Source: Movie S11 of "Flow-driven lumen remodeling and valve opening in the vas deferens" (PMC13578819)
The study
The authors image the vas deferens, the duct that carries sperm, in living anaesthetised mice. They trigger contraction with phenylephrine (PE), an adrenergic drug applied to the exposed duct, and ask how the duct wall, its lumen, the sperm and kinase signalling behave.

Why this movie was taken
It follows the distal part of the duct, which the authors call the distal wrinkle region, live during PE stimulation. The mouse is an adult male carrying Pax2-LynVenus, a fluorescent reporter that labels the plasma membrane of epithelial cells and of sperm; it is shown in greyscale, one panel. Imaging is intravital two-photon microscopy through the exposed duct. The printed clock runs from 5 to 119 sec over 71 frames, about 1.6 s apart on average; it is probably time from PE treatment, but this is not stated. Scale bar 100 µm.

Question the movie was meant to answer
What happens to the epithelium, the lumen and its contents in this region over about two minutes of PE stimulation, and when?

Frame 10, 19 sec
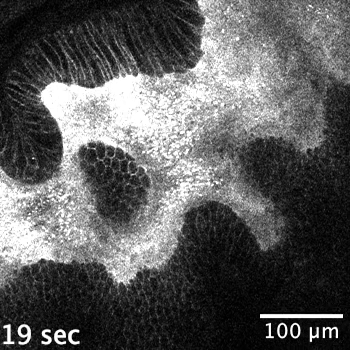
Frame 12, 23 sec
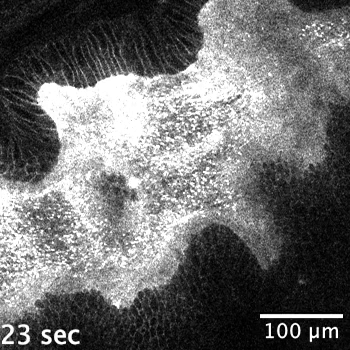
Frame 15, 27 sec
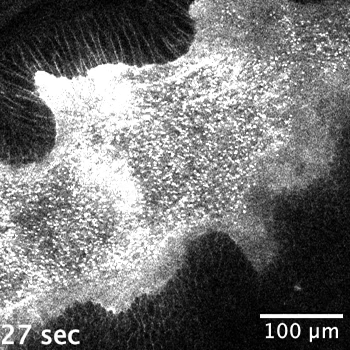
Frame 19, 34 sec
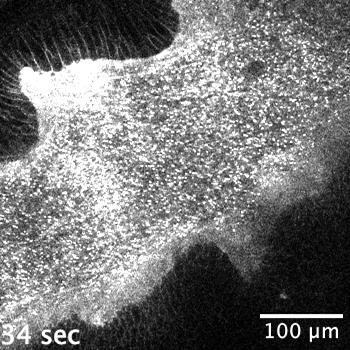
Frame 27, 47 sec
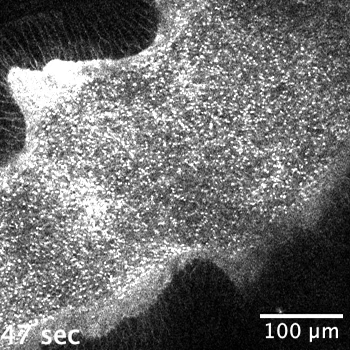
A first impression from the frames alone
A bright point in the lower wall retreats with the fold crest, suggesting real wall displacement. Seen: a small bright point outside the lumen, beside the lower fold, stays visible from about 23 to 47 sec. From 31 to 47 sec it moves away from the lumen by roughly 25 to 30 µm, close to the shift of the lower crest, with a similar sideways drift (contact-sheet estimate). Inference: if the plane were only sliding down the flank of the fold, the crest outline would recede while a fixed point in the tissue stayed put or vanished. Moving together favours true outward movement of this wall, so real widening, over a change of level in this interval. Between 14 and 23 sec the crest seems to drop more than what may be the same point, so fold lowering or a level change may dominate early. The notes did not use this marker.

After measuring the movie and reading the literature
A wall speck confirms the duct really widens
In one filmed duct, a bright speck and four patches of the same wall moved outward along with most of the inner fold's retreat while the opposite wall did not follow, so much of the widening between about 23 and 62 seconds is real wall movement, with a smaller part from the fold flattening or the view changing level.

When phenylephrine makes the mouse vas deferens contract, sperm enter a normally folded, closed distal stretch and its lumen opens. In one optical section, opening can be mimicked if tissue changes level. The first reader proposed a bright speck in the lower wall as an internal landmark. Depth was not recorded and only one duct was filmed, so level change cannot be fully excluded; within those limits the proposal holds.

The speck is real and compact. From 31 to 47 s it moves at least 24 µm outward and the crest 27 µm, both drifting left. At 23-40 s, before the scale bar interferes, it shares 90% of the crest's downward shift.

One speck is thin evidence, so I tracked membrane texture in the same wall. At 23-40 s, 4 of 4 patches move 23-27 px against 31.5 for the crest; at 40-62 s, 4 of 4 move 8-9 px against 15.6. Known-shift and null controls behaved in both periods; two other patches were untrackable. Thus 73-86%, then 51-58%, of the crest's retreat is shared by wall tissue. The remainder, larger than the speck alone suggests, is fold flattening or level change.

The opposite wall does not follow: its outline moves left and slightly up. Along an estimated duct axis everything slides about 46 µm together from 23 to 62 s; across it, speck and upper wall part by about 73 µm. The upper wall's vertical path is uncertain, because texture and outline disagree there.

Two periods differ. Before 23 s a similar speck fades and a tissue island vanishes, so level change is probably important, as the reader suspected. After 62 s the speck stops moving outward and slides along the duct, while the crest recedes 12 px more. Late texture tracking is weak, so flattening and slow level change cannot be separated.

Seen: wall tissue and crest move together and the walls part. Not tested: what drives it, or whether other ducts do the same; none of 4 other movies opened could show it.

The biology is already in the paper: lumen enlargement and unfolding in this movie, larger lumen and lamina propria perimeter in fixed tissue, narrow versus wide lumen in Fig. S2, and a passive-then-active model. Main figure images were unavailable. What is added is a live internal check in one movie: useful validation, modest novelty.

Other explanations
Focal plane sliding down the fold flank as the main cause: about 0.1 at 23-40 s and 0.2 at 40-62 s. Against: point and 4 of 4 texture patches move with the crest. For: unshared crest shift, and a structure inclined in depth could partly mimic movement. Likely important before 23 s, when an island of tissue vanishes and the point fades.

Whole-sample drift as the main cause (about 0.03): a shared 46 µm drift exists along the axis, but the walls part across it.

Fold flattening alone, no wall displacement (about 0.03 at 23-62 s): contradicted by point and patches; remains a substantial minor part, and the favoured account (with level change) after 62 s.

Different objects: below 0.05 for frames 12-36 (continuous path); about 0.3 across frames 8-11.

Scale-bar artefact: the point is visible well before it reaches the bar; later positions are limited by it.

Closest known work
PMC13578819 (source, opened): the nearest. Same: lumen enlargement, unfolding, larger lamina propria perimeter. Left as new: only the live internal check, 1 point and 4 patches in 1 movie, and the rough split of crest shift. PMC3749770 (review, opened by keyword passages): passages shown do not describe lumen opening. PMC8024294, PMC9177838 (not opened): lamina propria interstitial cells, an untested identity for the point. PMC12060976 (bladder filling, not opened).

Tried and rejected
Valley position beside the fold: threshold-dependent (y 244-267 in one frame). Upper-wall edge scan: jumped, replaced by template and texture tracking. Duct axis from the whole lower wall: biased by the scale bar. Optical flow on S12/S14 returned nothing; patch tracking there was uncontrolled and inconsistent (S12 +7.5% then negative; S14 about -4%). Two wall patches untrackable. Late-phase fold patches: one hit the bar, one failed its control. Identity of the early point left open.

